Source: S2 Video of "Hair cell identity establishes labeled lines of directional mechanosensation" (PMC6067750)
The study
The authors use live imaging in transgenic zebrafish larvae to ask how afferent neurons of the lateral line choose which mechanosensory hair cells to synapse with. Hair cells sit in small organs called neuromasts, in two populations of opposite planar orientation. One existing idea, the scaffold model, is that basal projections from hair cells guide the axons.

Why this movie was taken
It belongs to the axon-cutting experiments testing that model. A single lateralis afferent neuron is marked by mosaic mCherry (red); hair cells of one neuromast express EGFP (green; exact transgenic line not stated for this movie). The peripheral axon had been severed with a pulsed ultraviolet laser before filming; the hair cells are mature and were not ablated. Live confocal time-lapse of an anaesthetised larva, single panel, 74 frames, 500 by 500 pixels. Frame interval, total duration and scale are not stated. Thin, freely moving green extensions, if seen, are apical kinocilia according to the authors.

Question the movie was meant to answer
After the axon is cut, what do the red axon and the green hair cells do over time, and do the hair cells change shape or extend processes?

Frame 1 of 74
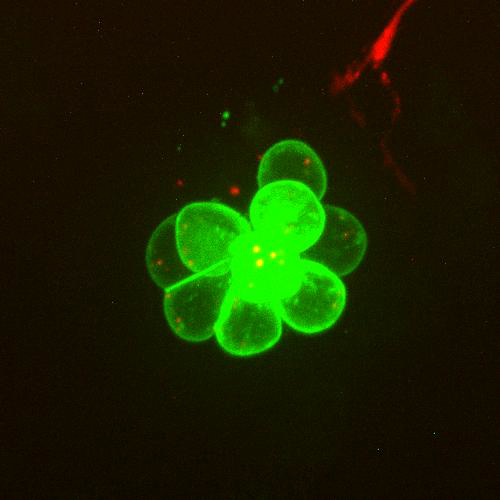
The neuromast is a water-motion sensor whose hair cells gather their apices at the centre and spread their rounded basal ends outward and deeper. When water deflects the apical hair bundles, mechanotransduction channels open and the cells release glutamate at basal ribbon synapses. From other work, each afferent neuron contacts many hair cells but mostly those of one planar orientation, so the brain can read flow direction. This frame does not reveal which orientation each cell has.

Here about eight EGFP-positive hair cells form an intact rosette, with the signal strongest at their edges and at the crowded centre where apices overlap. Their smooth, rounded bodies carry no evident basal processes, as expected of mature cells.

The mCherry-labelled afferent has no visible continuous connection with them. Its bright, thickened shaft ends short of the rosette in a blunt branch and fainter, beaded strands, one passing alongside the organ. This is probably the severed axon's surviving stump beginning to regrow, though the faint strands could be degenerating remnants. Isolated mCherry-channel spots around and over the hair cells may be axon debris or autofluorescence.

The experiment has thus separated the partners: if the scaffold model holds, hair cells deprived of this axon might extend basal projections to guide it back.

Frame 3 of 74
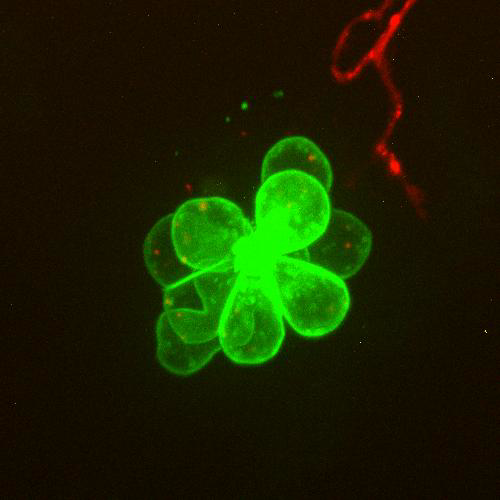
The afferent now carries a continuous branch alongside the neuromast, which fits a living, regrowing axon better than the degenerating remnants I considered earlier. The beaded strand brightens, joins the shaft and ends slightly farther along in a diffuse tip, while the former blunt branch bends back as a loop. Neither has visibly reached a hair cell. Regrowth probably depends on membrane addition and cytoskeletal assembly at the tips, but some of the apparent gain may come from deeper sampling.

Among the hair cells, a broad, notched EGFP-positive outline appears in the last step across two neighbours, on the side away from the axon, just as the crowded apical signal shrinks. Its interior also fluoresces well above the surroundings and its contour folds and doubles, so it looks like a thin-walled membrane sac that moved during the scan. It is probably a shed cell or loose membrane fragment; an extended hair-cell base is less likely, because the neighbours keep their own rounded outlines. In either case it lies away from the axon and gives no sign of guiding it.

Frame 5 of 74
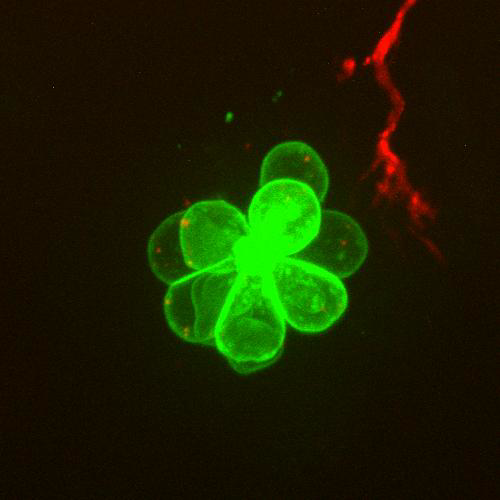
The cut afferent seems to be committing to one branch and searching with it. The loop thins and breaks in the intermediate step. It then vanishes except for a detached mCherry-positive blob and a stub beside the shaft, which suggests retraction or local fragmentation, though part may have left the imaged depth. Meanwhile the branch beside the neuromast advances and its tip changes from a single taper to several ragged processes, some angled toward the hair cells. These are probably exploratory growth-cone filopodia and side branches driven by actin, with microtubules later stabilising the successful ones. None has visibly reached a hair cell.

The hair cells keep their rounded bases and positions, with no process extending to meet the axon. The thin-walled EGFP-positive outlines jump to the axon-facing side, then back to the opposite side in overlapping folds. An anchored hair-cell base could not relocate like this, and cell-wide, enclosed outlines do not fit thread-like kinocilia either. A loose cell or membrane fragment shifting between scans remains the likeliest source. So far, regrowth proceeds without a visible basal scaffold.

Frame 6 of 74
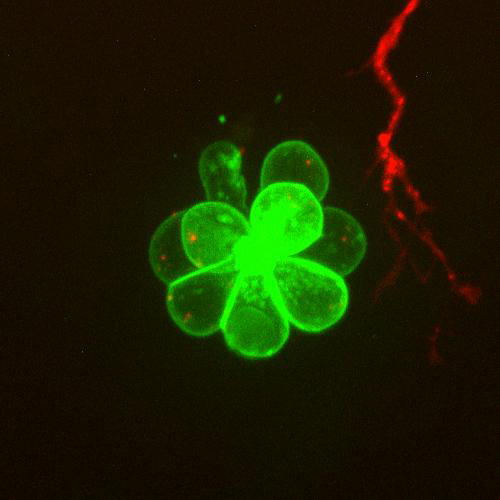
The cut afferent has changed from extending a single front to branching and searching along several paths. Its ragged tip resolves into at least two longer, thinner processes. One runs on beside the neuromast, level with the lower axon-facing hair cell but well clear of it, to a broad, growth-cone-like end, while a fainter one curves toward the hair cells but stops short of them. A separate faint fragment beyond the tip may be a branch partly outside the imaged depth. The detached mCherry-positive blob is gone and only a faint stub remains at the bend of the shaft, consistent with retraction of the failed branch.

The rosette cells keep their smooth bases. However, a broad, granular EGFP-positive body appears abruptly on the side facing away from the axon, as the thin outlines over other cells vanish. Its width and granular interior suit a dying cell or membrane fragment, probably the same loose body now caught in another position. A hair-cell projection is less likely, and the body does not bridge to the axon.

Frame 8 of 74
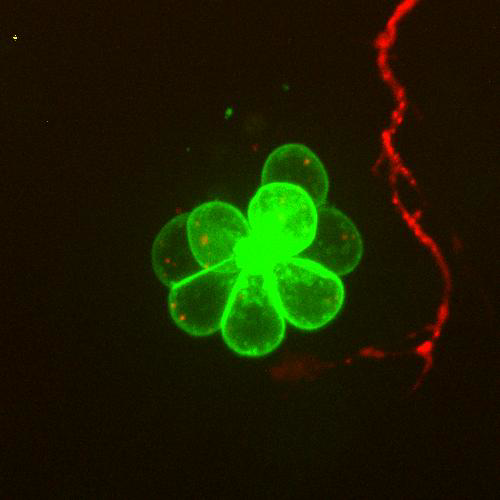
The regrowing afferent has turned back toward the organ, and its front now reaches the edge of the rosette. Its leading branch first runs on past the hair cells, then sends a thin, beaded process sideways beneath them. The process ends in a broad, diffuse growth cone beside the lowest hair cell, having crossed roughly two hair-cell widths in the last step; a second thin tip continues away. The leading shaft brightens and becomes continuous, while the fainter process that curved toward the hair cells thins and disappears, consistent with consolidation of one path and pruning of another. The isolated fragment noted earlier was probably part of this advancing branch.

The nearby hair cells keep smooth bases and send out no visible process, so the turn occurs without a basal scaffold. Diffusible cues or unlabelled supporting or glial cells might guide it. Contact is not resolved, and proximity does not show a synapse. The granular EGFP-positive body dims, then vanishes, so it was transient or left the imaged depth.

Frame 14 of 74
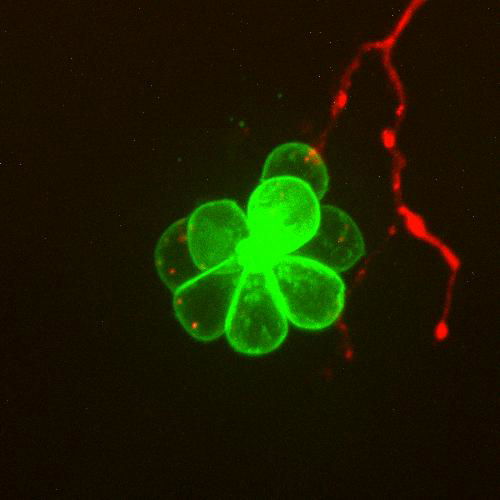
The afferent overshoots the organ, abandons that path, and reaches the hair cells through new side branches instead. Its leading branch first races on beneath and past the rosette behind a broad growth cone, reaching the limit of the imaged field, then withdraws over the next few frames. The remaining shaft becomes thick and kinked, then ends in a rounded bulb, consistent with retraction, probably by actomyosin contraction and microtubule loss drawing cytoplasm back. So the consolidation I inferred earlier was only temporary.

Meanwhile, a collateral sprouts upstream during the overshoot, from the same bend of the shaft that had carried the discarded loop, so this site probably kept the capacity to branch. It lengthens until its mCherry signal overlaps the edge of the outermost hair cell nearest the incoming nerve. A second, beaded branch leaves mid-shaft during the withdrawal and skirts the axon-facing hair cells. Material from the failed branch may feed both.

The hair cells keep smooth bases, with no visible projection preceding either approach. This weakens the scaffold model here and favours axon exploration, perhaps biased by local cues. Overlap in projection does not establish a synapse.

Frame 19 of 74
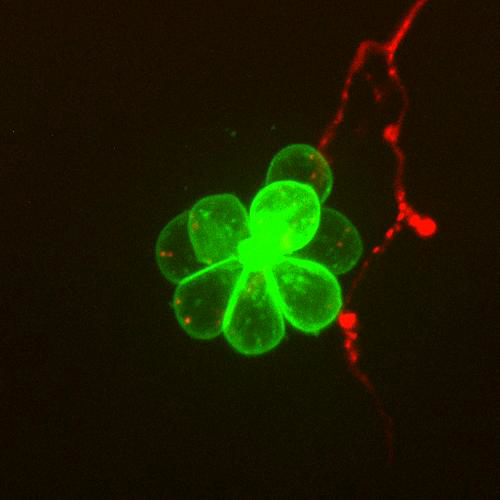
The afferent makes its first, thin crossing of the neuromast through the collateral nearest the incoming nerve. From the outermost hair cell this branch sends a straight process over the brightest hair cell to the crowded centre, and within a step or two its signal continues onto the hair cell farthest from the nerve, about three hair-cell widths in all. It stays dim and broken, as expected of a fine exploratory process, probably actin-driven and not yet well supplied with microtubules.

Elsewhere, the abandoned leading branch collapses almost entirely in one step into a swollen mass with a short tail, which rounds into a bulb on its stub. The mid-shaft collateral fills with mCherry-positive beads, swells next to the base of the lower axon-facing hair cell, and sends a thin tip well beyond the organ. Membrane and cytoplasm from the collapsed branch may supply these side branches, though new supply from upstream could do the same.

The hair cells show only tiny, fleeting points and no sustained basal projection ahead of the crossing process. Reaching several cells in projection, or swelling beside one, could mark early contact but does not prove a synapse.

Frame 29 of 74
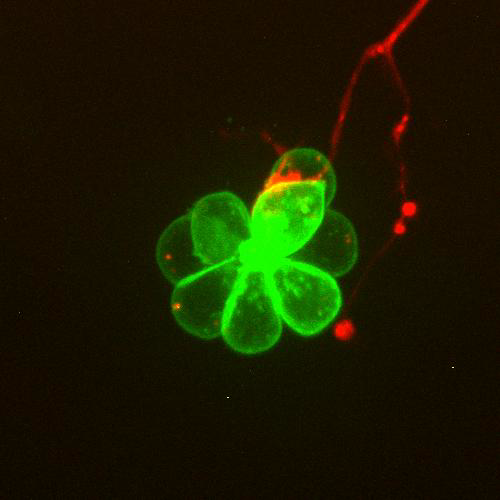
The afferent first gives up its thin crossing of the organ, then puts its growth into an arbor close to the incoming nerve. The process that had reached the hair cell farthest from the nerve persists for a few frames, then withdraws stepwise to the centre and back over the brightest hair cell. Almost at once the same collateral fans out across the outermost hair cell. It sends a broad growth cone beyond that cell, which then fades, while dense mCherry builds up along the base of the neighbouring bright hair cell. Adhesion or local signals probably stabilise this part, but synapses are not shown.

The mid-shaft collateral I thought was being supplied instead fails: its long tip withdraws early into a bulb beside the lower hair cell, and its connecting strand thins. The older failed branch shrinks to beads, consistent with retraction and pruning.

The bright hair cell's rounded base becomes flatter and angular, with short points, while the thin process is drawing back across it and before the dense arbor forms. It could be responding to the axon or being deformed by it or by neighbours. No long projection leads the axon in, though "smooth bases" no longer fits this cell.

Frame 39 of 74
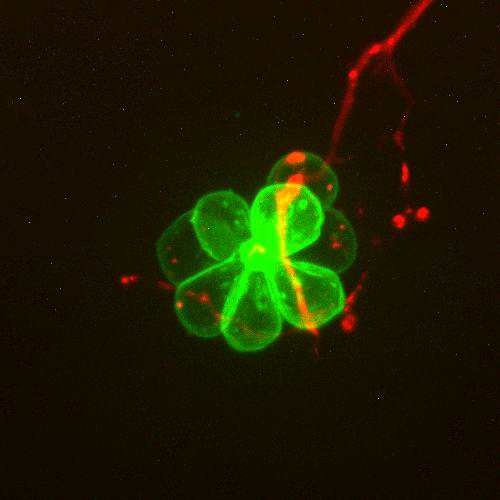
The upstream collateral crosses the organ for a second time, and this crossing becomes a main route. Within one step it runs from the bright hair cell, past the rosette centre, to the lower axon-facing cell, a different target from its first thin crossing. This branch persists and thickens, probably through microtubule entry and delivery of membrane. Its end keeps exploring: it splits over the lower cell and briefly passes beyond its base, pulls back and curves around that base as a ring, then straightens and exits beyond it again. From the base, beaded processes spread beneath the next hair cells and finally extend past the far side.

Side branches outside the rosette grow briefly, then withdraw, while the older failed branch breaks into beads. This fits selective stabilisation near hair cells, though synapses remain unproven.

The bright hair cell rounds up again, so its angular shape was reversible. Short points appear on several hair cells, including one where the axon exits, but none bridges the axon's path beforehand. This again argues against a required long scaffold, while leaving room for local hair-cell responses.

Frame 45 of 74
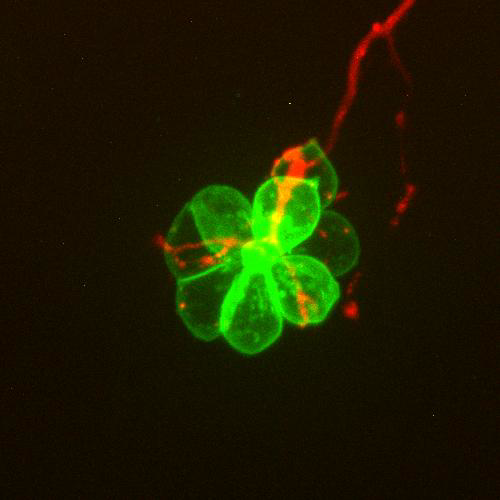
The afferent is redistributing its arbor: it opens a new front among the far-side hair cells while its branch over the lower axon-facing cell weakens. The beaded processes that had passed the far side withdraw first. A new branch then leaves the crowded centre, loops over the neighbouring far-side cells, swells into a probable growth cone and splits into thin processes reaching the outer cell's edge. The lower branch pulls its tip back to that cell's base, fans out briefly, then thins. So the "main route" I described is stable only as far as the centre. Competition for membrane and cytoskeletal supply could explain this trade-off, as could independent turnover.

Over the outermost cell nearest the nerve, mCherry-positive processes thicken and spread around its base, fitting local stabilisation, though not proving synapses.

That cell and its bright neighbour end with short basal points. The outermost cell's point faces the incoming axon but appears after the axon's arrival, suggesting a response or mechanical pull rather than guidance. No hair-cell projection precedes the far-side branch.

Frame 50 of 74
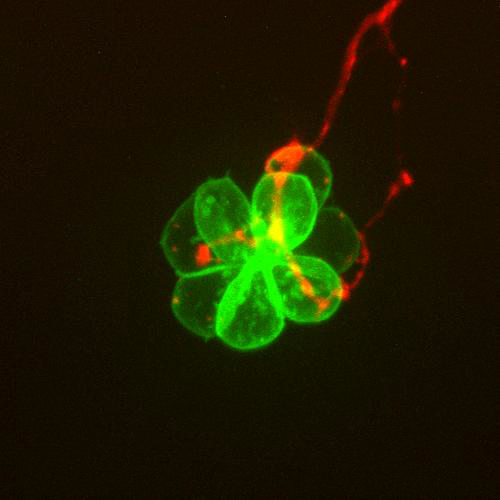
The afferent reverses the trade-off I described: its far-side front collapses while its branch over the lower axon-facing hair cell recovers. The far-side processes pull back from the outer cell's edge almost at once, merge, and end in a compact bulb on a thinning strand. The lower branch first narrows but stays continuous, then thickens with mCherry, briefly shoots a tip past the cell's base, withdraws it and turns sideways toward the old bulb at that cell's edge. Meanwhile, beads line up between that bulb and the mid-shaft collateral and become a nearly continuous strand, so calling this collateral failed was premature. It may be regrowing or refilling a surviving thread; two branches of one neuron now converge on the same cell, though fusion or synapses are not shown.

The arbor on the outermost cell and the trunk to the centre persist, probably stabilised by adhesion and microtubules. Short hair-cell points come and go, including on cells away from the growing tips, and none leads a branch, which further weakens a scaffold role.

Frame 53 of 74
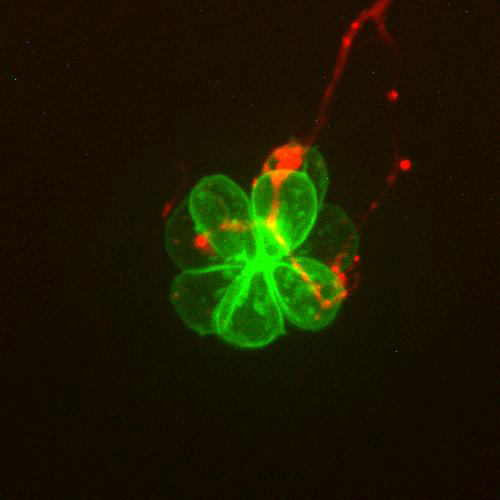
The afferent now concentrates on the base of the lower axon-facing hair cell, while its routes elsewhere prove brief. There the lower branch bends sideways and thickens until its mCherry signal forms a small loop with the old bulb at that cell's edge, which breaks into a bead cluster with fine processes. Two branches of one neuron may be touching or only overlapping in projection. The mid-shaft strand breaks almost at once and returns only as faint beads, so the refilling I described was short-lived. The cluster may now depend on the lower branch, but a thread too thin to detect could still supply it.

On the far side, a new branch crosses the upper hair cell and passes its outer edge within about a step, then fades over the cell, leaving dim outer fragments. This probably reflects a weakly supported probe withdrawing or fragmenting. The outermost-cell arbor and central trunk endure.

Hair cells show only short, shifting points, and none leads the far-side probe or the loop, so local axon exploration still explains regrowth better than a scaffold.

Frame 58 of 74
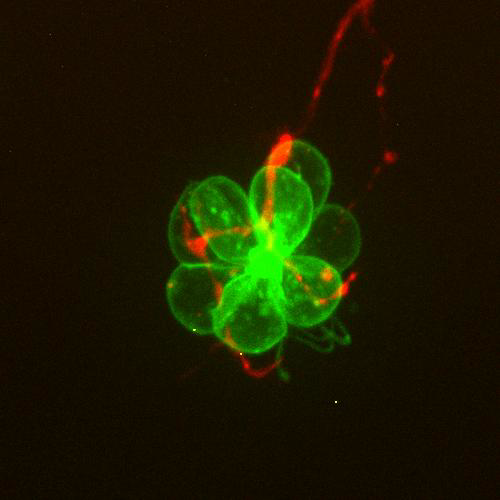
The afferent returns to the hair cell farthest from the incoming nerve, now by a far-side route. The far-side bulb, which I had taken for part of a failing front, stays linked to the centre and becomes a branch point. A beaded process descends from it between neighbouring cells to this distal cell's flank, weakens, then abruptly passes the distal cell's base and hooks beneath it with a second faint tip. Actin-driven extension along a partly stabilised path probably explains this burst.

The arbor over the outermost cell narrows from a broad cap into a compact strand along one side, so its trunk persists but its spread does not. The lower branch thins yet still reaches a compact bulb at its cell's edge.

Hair-cell bases remain rounded, with only brief points. Fine EGFP-positive threads, some bent back like hairpins, appear last, together with the bright apical centre, fitting kinocilia that have come into the imaged depth. One lies near the axon's hook, but only after the branch has arrived and probably at another depth, so it is not evidence for a scaffold.

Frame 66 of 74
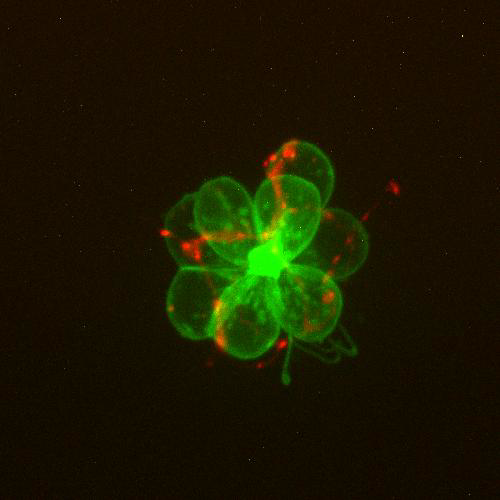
The afferent opens a route inside the rosette to the axon-facing hair cell that the arbor had largely bypassed. A faint side branch leaves the central trunk, crosses the bright hair cell to its edge, then continues as a thin, beaded process over the next cell and down toward the lower one. This is probably another actin-driven probe. It looks more broken at the end, but both markers are dimmer in that last frame, so loss of support is not established.

The incoming shaft disappears almost whole in one step. The organ shifts in the same step, the arbor keeps its mCherry and goes on growing, and no trail of fragments replaces the shaft, so it probably left the imaged depth; degeneration is less likely.

Among older branches, the hook beneath the distal cell shrinks to beads and the bulb at the lower cell's edge fades, while the route along the distal cell's flank endures. The branch from the centre to the lower cell stays thin but continuous. The outermost cell's arbor becomes a bead cluster.

The hair cells keep rounded bases with tiny points, and none precedes the new branch, again arguing against a scaffold.

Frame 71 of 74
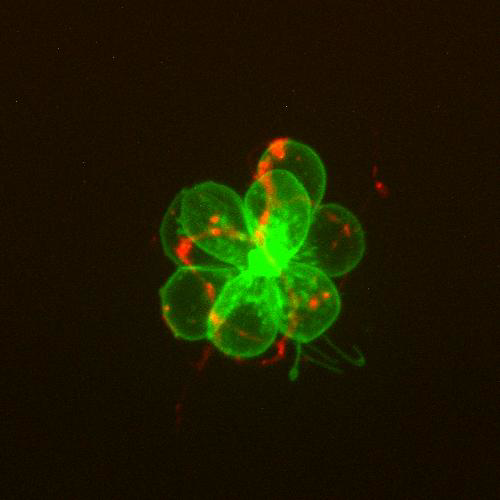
The afferent reinforces its route from the organ's centre to the lower axon-facing hair cell and carries it on beneath the distal cell. The branch was thin rather than lost in the preceding, dimmer frame. It is bright again at once, forks near the lower cell's base, then thins. From that base an arc curves under the distal cell toward the branch on its flank, so processes of one neuron now nearly encircle this cell. The arc probably follows a favourable surface such as the cell's base or an unlabelled supporting cell; fusion or synapses are not shown.

Another process shoots from the distal cell's flank well past the organ, beads while still extending, then dims and shortens somewhat without disappearing.

The outermost-cell bead cluster condenses into a thick band continuous with the central trunk, and the far-side branch point persists; this argues against degeneration of the arbor. A beaded strand briefly reappears along the nerve-facing approach, so a thin supply may remain there.

The hair cells keep rounded bases with only tiny points, none preceding either branch.

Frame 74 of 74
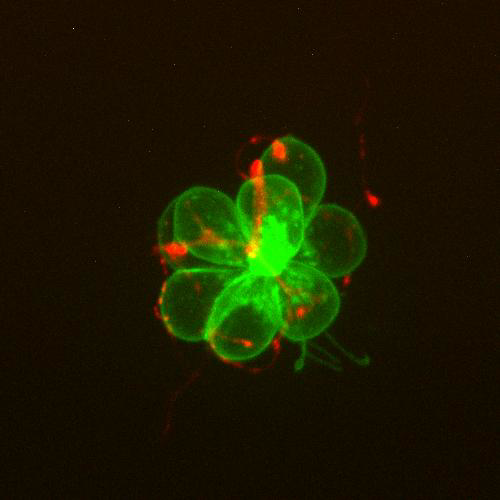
The afferent ends the movie with a stable core in the rosette and an outer arbor that is still being remodelled. It re-explores the bypassed axon-facing hair cell: beads become a nearly continuous process crossing from the bright cell and ending in a swelling, then the process almost vanishes within a step. A return along the same path suggests a surviving thread or a favourable surface, but not enough support to hold the branch.

From the far-side branch point, the flank route fades as beads line the neighbouring cell's outer edge, while the lower branch curves beneath the distal cell as a thinning arc. The process reaching past the organ re-extends, then dims but is still present, so it has not been pruned. The central trunk thickens, but the outermost-cell band I called continuous separates into two swellings joined by a faint loop. A beaded thread with a terminal bulb also reappears along the nerve-facing approach, so a thin supply remains plausible.

The hair cells stay rounded, and the only long EGFP-positive threads look like kinocilia. In this movie the axon reinnervates the organ's territory without a visible basal scaffold, though synapses remain unshown.

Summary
Lateral-line hair cells convert water motion into glutamate release onto afferent axons, so cutting an axon breaks its path to the brain. No frame interval is given, so times are frame numbers.

At frame 1 the severed afferent ends short of an intact rosette of about eight hair cells. By frame 8 it has regrown alongside the organ and turned beneath it, probably by actin-driven exploration with microtubules following. The axon overshoots, then withdraws this branch into a bulb (frames 8–19). A collateral from the bend that had carried a discarded loop reaches the outermost hair cell by frame 14. It sends a thin process across the rosette to the farthest hair cell (frames 17–21), withdraws it by about frame 24, arborises over the outermost cells by frame 29, and crosses again at frame 31, this time lastingly.

From frames 39 to 74 the afferent keeps remodelling: outer branches extend, bead and often withdraw, while the trunk to the centre persists. Its incoming shaft leaves view between frames 59 and 60, probably through a depth change. Hair cells stay largely rounded, with brief deformations and short points. The axon regains the organ's territory, but synapses are not shown.

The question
After being cut, the axon regrows, explores, prunes failed branches and arborises among the hair cells (frames 8, 14, 18, 29, 31, 39, 53, 74). The mature hair cells keep their positions and mostly rounded bases. One becomes angular from about frame 23 and recovers by frame 39; several make short, transient basal points, at most about an eighth of a cell width along the rosette's outline. No sustained projection precedes or bridges an axon's approach. The long threads from frame 58 look like kinocilia, and the cell-wide bodies of frames 3–7 are probably a loose cell or membrane fragment.

The movie answers clearly what the axon does, and partly whether hair cells extend processes: brief, thin or out-of-plane ones could be missed. In other work only newly formed hair cells bear basal projections, up to 15 µm long, and mature ones do not (PMC4441055), so their absence here is expected. The movie argues against a required long scaffold, but one neuromast cannot exclude local hair-cell cues, and synapses and orientation preference are untested.

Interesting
1. The afferent reaches the rosette mainly by an upstream collateral after its leading branch overshoots and withdraws (frames 8–31). It leaves the same bend as an earlier discarded branch and crosses thinly once before the lasting crossing. Failed growth may free material for side branches. The sequence is clear; the causal link is a guess. Cutting or stabilising the leading branch and tracking labelled vesicles would test it.

2. Branches beyond the organ usually withdraw, while the central trunk lasts from frame 31 to 74; one outside process is still present at the end. Contact with hair cells or unlabelled supporting cells may stabilise branches. I am moderately confident in the pattern, less so in the cause. Labelling microtubules, supporting cells and pre- and postsynaptic proteins, or ablating chosen cells, could separate these.

3. One hair cell becomes angular as the first thin process draws back across it and before the dense arbor forms (frames 22–29), then rounds up. It could be responding to the axon or be pushed by neighbours. Confidence is low, because this is one cell in projection. Membrane and actin reporters in three dimensions, compared with uninnervated neuromasts, would test it.

